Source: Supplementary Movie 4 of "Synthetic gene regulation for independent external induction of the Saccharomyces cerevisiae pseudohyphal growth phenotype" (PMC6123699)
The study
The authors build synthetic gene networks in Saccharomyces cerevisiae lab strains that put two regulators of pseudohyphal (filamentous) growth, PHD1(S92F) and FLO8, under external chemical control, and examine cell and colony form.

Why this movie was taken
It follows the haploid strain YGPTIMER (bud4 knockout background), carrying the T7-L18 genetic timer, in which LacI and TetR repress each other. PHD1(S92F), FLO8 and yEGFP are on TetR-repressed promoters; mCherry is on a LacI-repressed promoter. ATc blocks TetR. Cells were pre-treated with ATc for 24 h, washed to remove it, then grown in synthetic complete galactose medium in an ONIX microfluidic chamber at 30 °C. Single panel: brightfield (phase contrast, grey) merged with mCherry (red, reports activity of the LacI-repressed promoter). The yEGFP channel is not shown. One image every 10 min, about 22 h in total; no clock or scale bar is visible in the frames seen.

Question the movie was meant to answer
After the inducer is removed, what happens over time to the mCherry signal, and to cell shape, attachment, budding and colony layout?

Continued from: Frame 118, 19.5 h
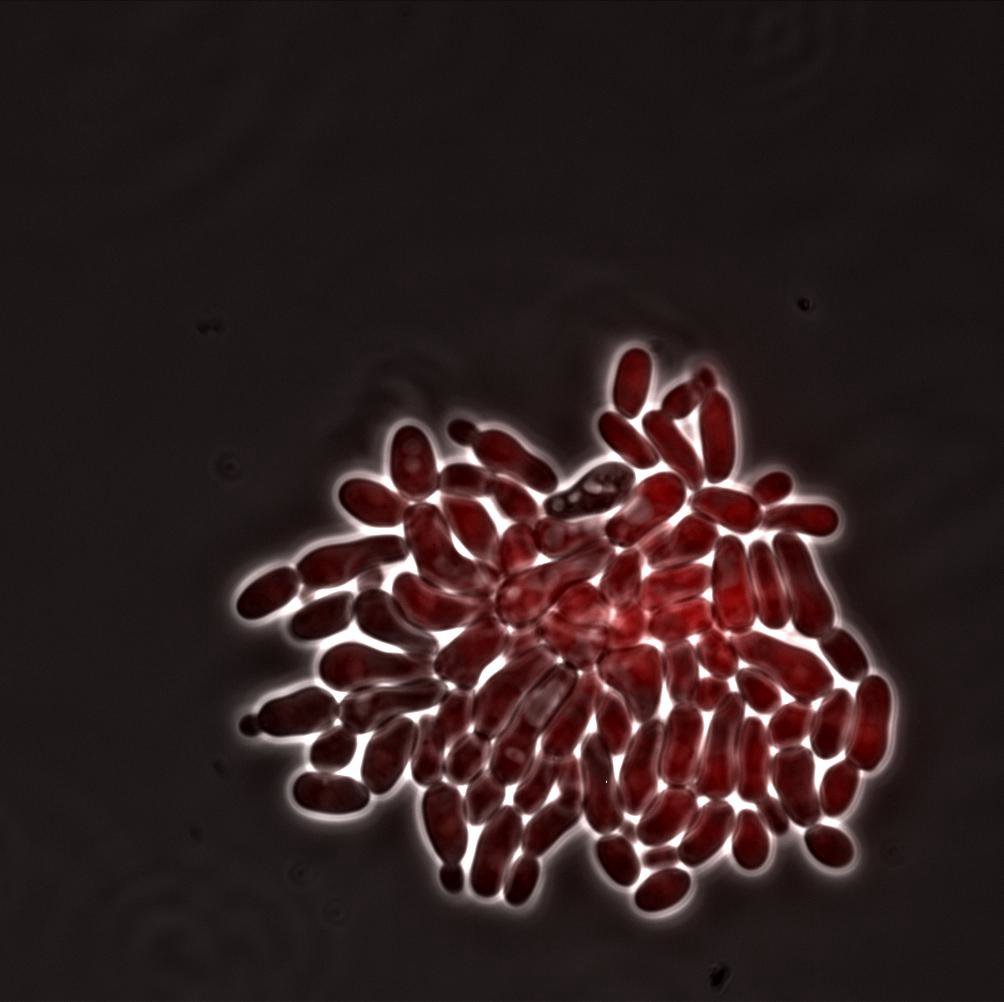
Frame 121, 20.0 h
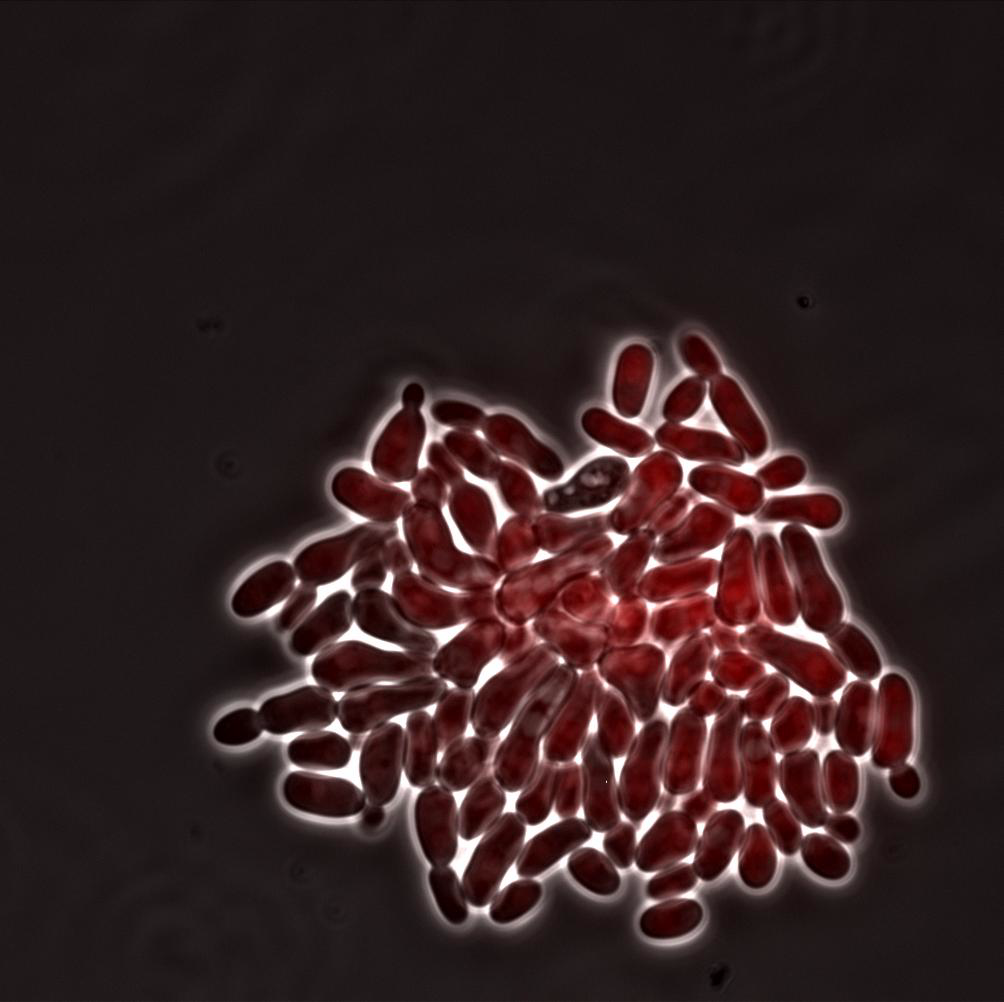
The colony is well into another round of budding, and bud shape now looks mixed. The bud on the club near the upper rod and one at the lower outer edge grow from bumps into slender forms about twice as long as wide, while a dim-lineage bud fills into a shorter oval. Some apical bias therefore remains, and shape does not track mCherry neatly in these unfinished buds. My case for fading elongation at 19.5 h holds only for some cells, perhaps because Phd1, Flo8 or their products decay unevenly.

Fresh buds emerge from free poles on opposite outer flanks by 19.8 h, so polar budding persists. Along the lower edge, two short daughters are pushed outward as buds enlarge at their old necks. In the upper branch, a rod swings crosswise within the last 10 minutes, again consistent with freed or flexible necks, yet no cell leaves.

mCherry shows no clear further rise: the dim lineage still lags, and the upper rod remains dim and unbudded.

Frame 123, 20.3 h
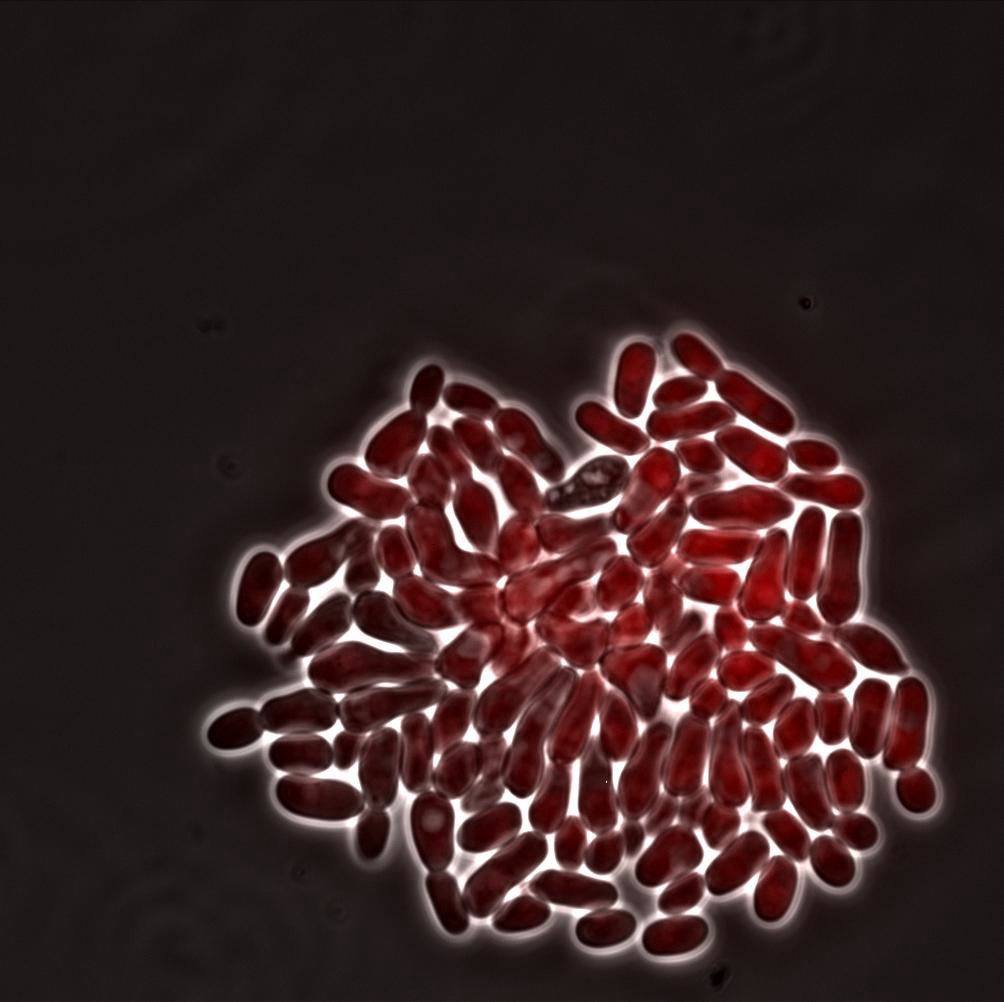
Growth pressure reorganizes the colony abruptly in the first 10 minutes. In the upper branch, rods swing into near-parallel stacks and are pushed outward, and previously overlapped cells become distinct there and in the centre. The next 10 minutes add little movement, so this looks like sudden release of stress built up by growth. Along the lower edge, a rod turns crosswise and a short daughter moves outward, while small cells occupy the gap behind them. Necks evidently flex or have separated, but weak adhesion, crowding or chamber confinement could still hold the cells together.

The fresh flank buds keep growing: two on the dimmer side become short ovals, while one on a brighter cell stays nearly round. Isotropic growth in the brighter cell would fit declining Phd1 and Flo8, but these buds are unfinished and long rods persist.

mCherry rises by about a seventh across the colony, in dim as well as bright cells. Most of this comes with the rearrangement, so sharper focus may exaggerate it, but the direction fits continued derepression. The far lineage still lags, and the vacuole-filled upper rod stays dim and unbudded.

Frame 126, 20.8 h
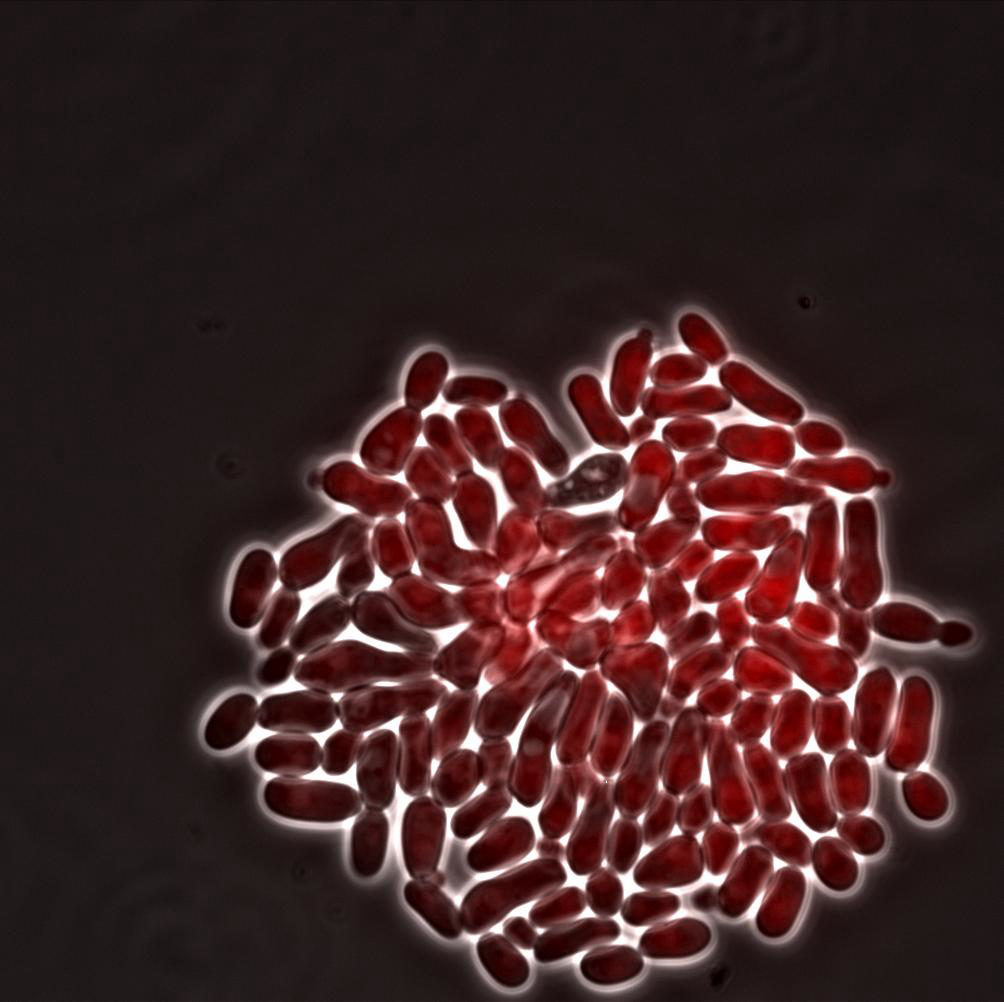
Another round of budding begins around the colony's edge, still at free poles. A slender cell on the brighter flank buds at its outer tip by 20.5 h, then swings to point outward by 20.7 h, bud leading. Bumps appear on outer rods of the upper branch and on the opposite shoulder by 20.8 h, probably new buds.

The bud on the brighter cell enlarges to only slightly longer than wide, and one on the dimmer side mainly widens. Both fit weaker apical growth, but because it occurs on both sides, mCherry level does not predict bud shape.

Between 20.5 and 20.7 h, stacked rods rotate and a central rod is pushed outward, a second sudden yielding to growth pressure. On the lower edge, a small bud fills a rod's old neck as the daughter is displaced. The cells remain clustered.

mCherry edges up in several branches, including some dimmer outer cells, so the switch probably continues; the vacuole-filled upper rod remains dim and unbudded.

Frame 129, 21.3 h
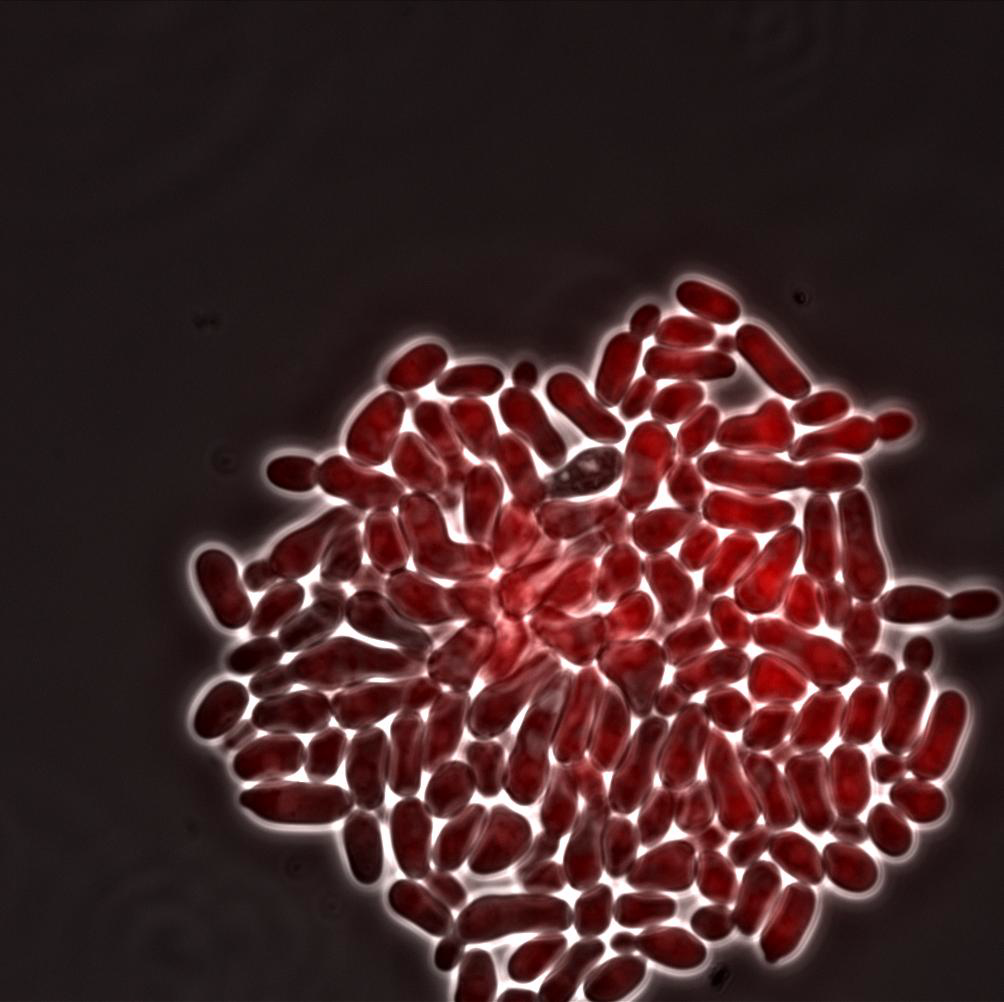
The bumps I called probable buds on the upper branch and opposite shoulder at 20.8 h are confirmed as buds. In half an hour the shoulder bud becomes an oval about one and a half times as long as wide, while the two upper-branch buds stay shorter. The bud on the outward-pointing cell lengthens into a slender form, so apical growth still varies between cells. Further buds emerge from free poles on the brighter flank by 21.0 h and beside the upper rod's notch by 21.2 h.

Growth pressure yields in separate places. Upper-branch rods shift by 21.0 h, opening a gap; lower-edge cells are pushed outward by 21.2 h; and a dim-flank cell swings away by 21.3 h as a small cell, probably a replacement bud, occupies its old neck. Local release fits flexible or freed necks, while the colony stays together.

mCherry edges up, including in parts of the lagging lineage, consistent with TetR gradually gaining control there too. The upper rod remains dim and unbudded, so it may be unhealthy rather than merely slow to switch.

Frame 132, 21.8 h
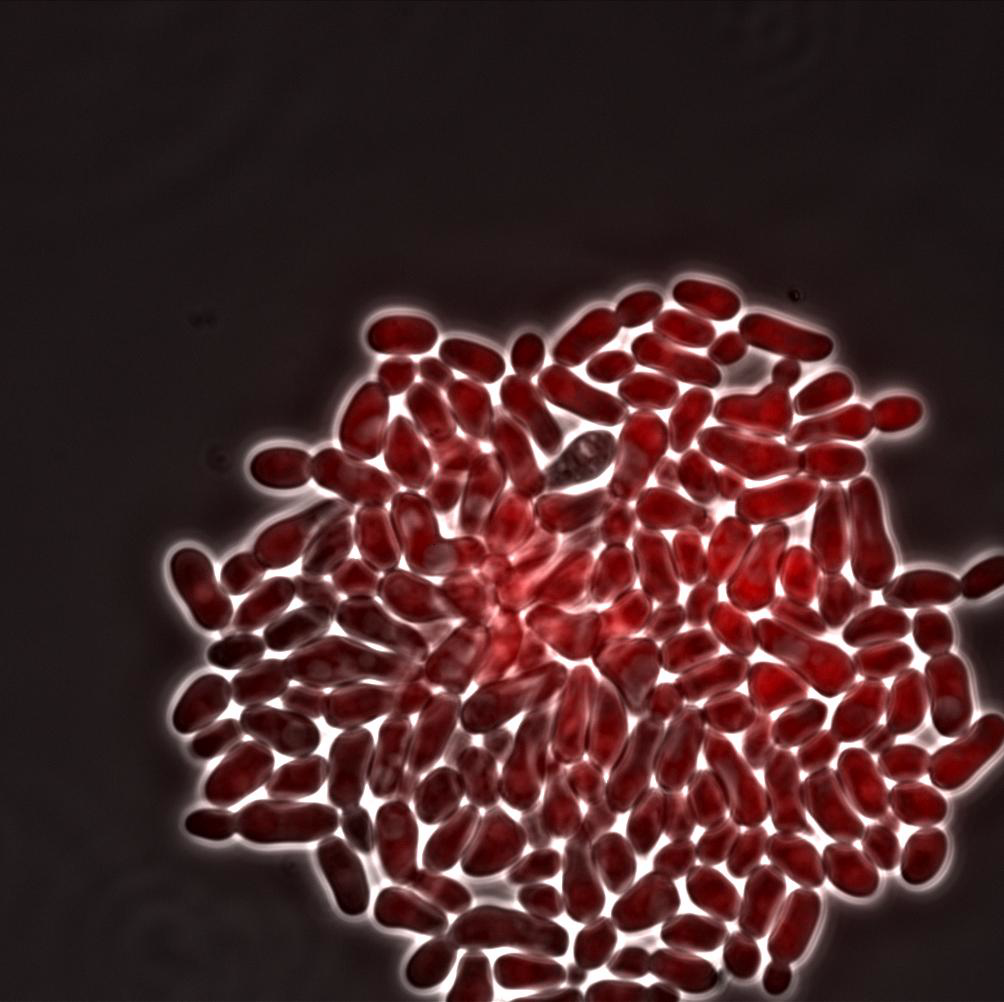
The colony keeps budding mainly from free cell poles, and apical growth persists in at least some cells. On the dimmer flank, a long rod shows a bud at its outer tip by 21.5 h; it is a rounded knob at 21.7 h and an oval about one and a half times as long as wide by 21.8 h. A brighter lower-edge rod also buds at its tip, but this bud stays small and rounder.

The small cell I suspected as a replacement bud on the dim flank fills into an oval, supporting that reading. On the upper flank, a cell swings crosswise by 21.7 h over a small cell at its old neck, again suggesting a freed or flexible junction.

Pale bodies, probably vacuoles, become distinct in several cells together, so focus may contribute. mCherry barely changes while the colony grows, so synthesis now roughly matches dilution; the inner dim-flank cells still lag, and the upper rod remains dim and unbudded. The reporter's rise has thus preceded any uniform return to ovoid growth. In the companion recording yEGFP is by now close to background in most cells, so continued strong expression of Phd1 and Flo8 is an unlikely reason; lasting downstream products or a cause outside the circuit may keep some buds long.

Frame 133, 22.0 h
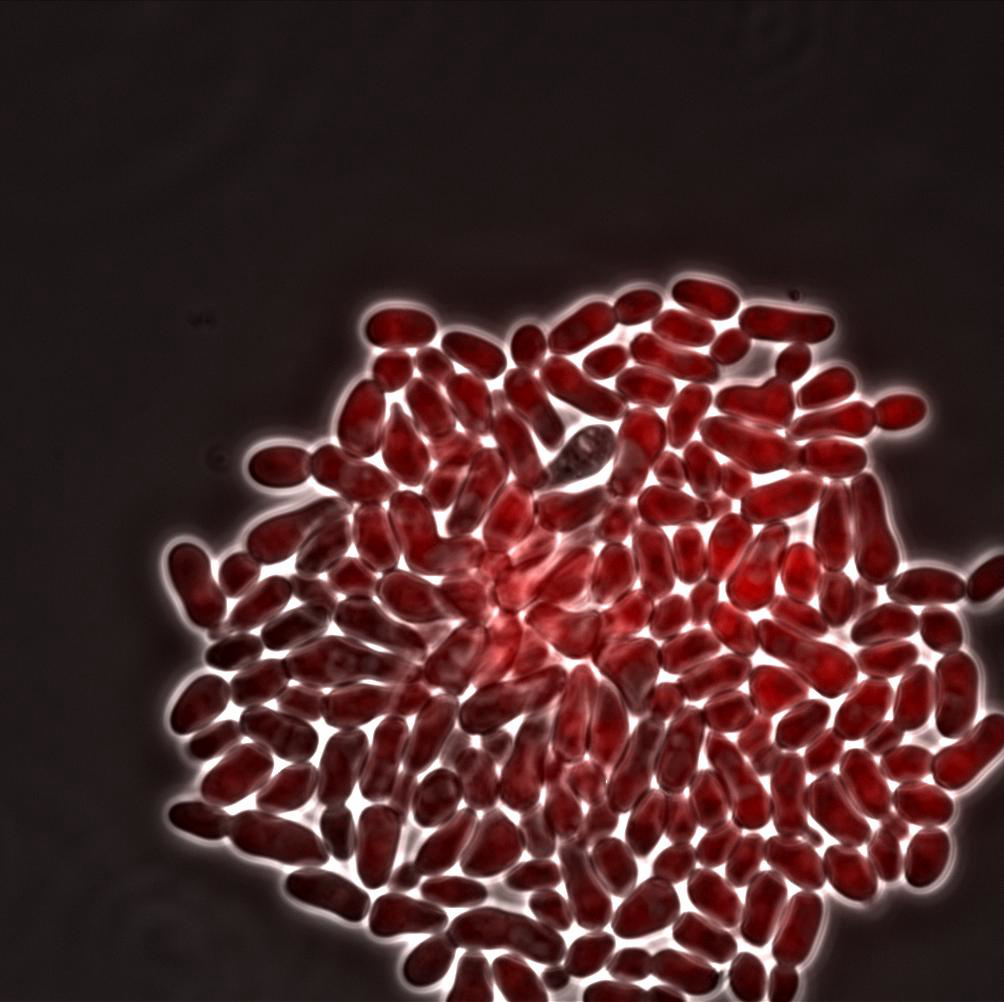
Growth pressure yields again on the dim flank, where crowded cells are pushed outward while still budding at their poles. The long rod there tilts and moves out with its tip bud leading. That bud lengthens by roughly a fifth to about twice its width, with little widening, so secretion in this low-mCherry cell is still biased toward the tip. Next to it, a rod swings from nearly upright to nearly flat along the edge, while the small cell behind it, probably a replacement bud at its old neck, widens. This again suggests a freed or flexible junction.

On the brighter upper flank, the bud from the notched cell enlarges but stays nearly round, and the rod beyond it is displaced. A tiny bump at the inner end of an outer dim-flank rod may be a new bud.

mCherry does not visibly change, and the upper rod remains dim and unbudded. At about 22 h, the switch has therefore advanced in most lineages, but unevenly, while polar budding, clustering and many elongated cells persist.

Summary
The timer is a pair of mutually repressing proteins. ATc blocks TetR, which should favour LacI and expression of PHD1(S92F) and FLO8. After washing, TetR should regain control as LacI is diluted or degraded, allowing mCherry expression.

The four founding rods first resumed growth slowly, making about seven cells and buds by 7.8 h. The lower rod first budded at about 6.8 h, then cycled roughly every 2.1–2.2 h. Budding from cell poles with poor separation built branched chains, containing about 26 cells and buds by 14.7 h.

mCherry stayed low for about 12.5 h. It then rose in the first daughter's lineage, within about an hour in the lower rod's, and from about 14.5 h in the second daughter's, reaching most cells by 16.8–18 h. From about 13.8 h, daughters increasingly pivoted off their necks, and crowding turned the chains into a dense fan of well over 100 cells by 22 h. Many later cells were short ovals, but rods and tip-focused buds persisted. The reporter thus switched before shape changed uniformly.

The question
The movie answers partly. mCherry clearly rises after a long delay: median cell signal is near 10 units at 8–12 h, 18 at 14.7 h, 45 at 20.0 h and 65 at 22.0 h, with little gain after 21.3 h. Overlap adds brightness centrally, but outer cells brighten too.

The companion Supplementary Movie 3 shows the same cells in yEGFP. That signal falls from the first hours, with no net gain in colony total through the long mCherry lag, so the TetR-repressed promoters probably shut off early. Bleaching or turnover may add to dilution, since the non-budding upper rod fades too. The timer's two halves are therefore separated by many hours.

Budding stays mainly polar throughout. Elongated chains become a crowded mat containing more short cells: among well-resolved cells and buds, median length-to-width is about 2.2 at 14.7 h and 1.6–1.9 from 18.8 h, in small samples. Elongation weakens without disappearing. Junctions loosen or flex, yet cells remain clustered, so the movie cannot distinguish adhesion from crowding or chamber confinement. Bud4 also helps septin-ring integrity at cytokinesis [PMC10617600], so its loss could itself hinder separation. Without direct regulator measurements or a continuous-ATc control, it cannot show that losing Phd1 and Flo8 causes the shape changes.

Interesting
First, switch timing appears lineage-linked: the branches rise in sequence, while part of the lower rod's lineage lags despite budding. These laggards have yEGFP as low as their bright neighbours, so slower dilution alone does not explain them; inherited LacI or correlated noise could. I am moderately confident in the pattern, less in its cause. Many tracked lineages with both reporters and tagged LacI would test it.

Second, the upper rod never clearly buds. It fills with probable vacuoles by 14.7 h and looks pale and granular by 20.0 h. Its weak late signal rises in both reporter channels, as autofluorescence of a dying cell might. I am confident it is abnormal; ageing, wash stress or death are guesses. A viability dye, a vacuole marker and bud-scar staining would help.

Third, new buds repeatedly fill old necks as daughters pivot away, and crowded rods shift suddenly, notably at 20.0–20.3 h. Repeated polar budding may help break chains open by wedging daughters aside. I am fairly sure of the movements, unsure of septum release. Septum and wall labels, flow challenge, and FLO11 or chitinase (CTS1) mutants could separate adhesion, incomplete septation and confinement.

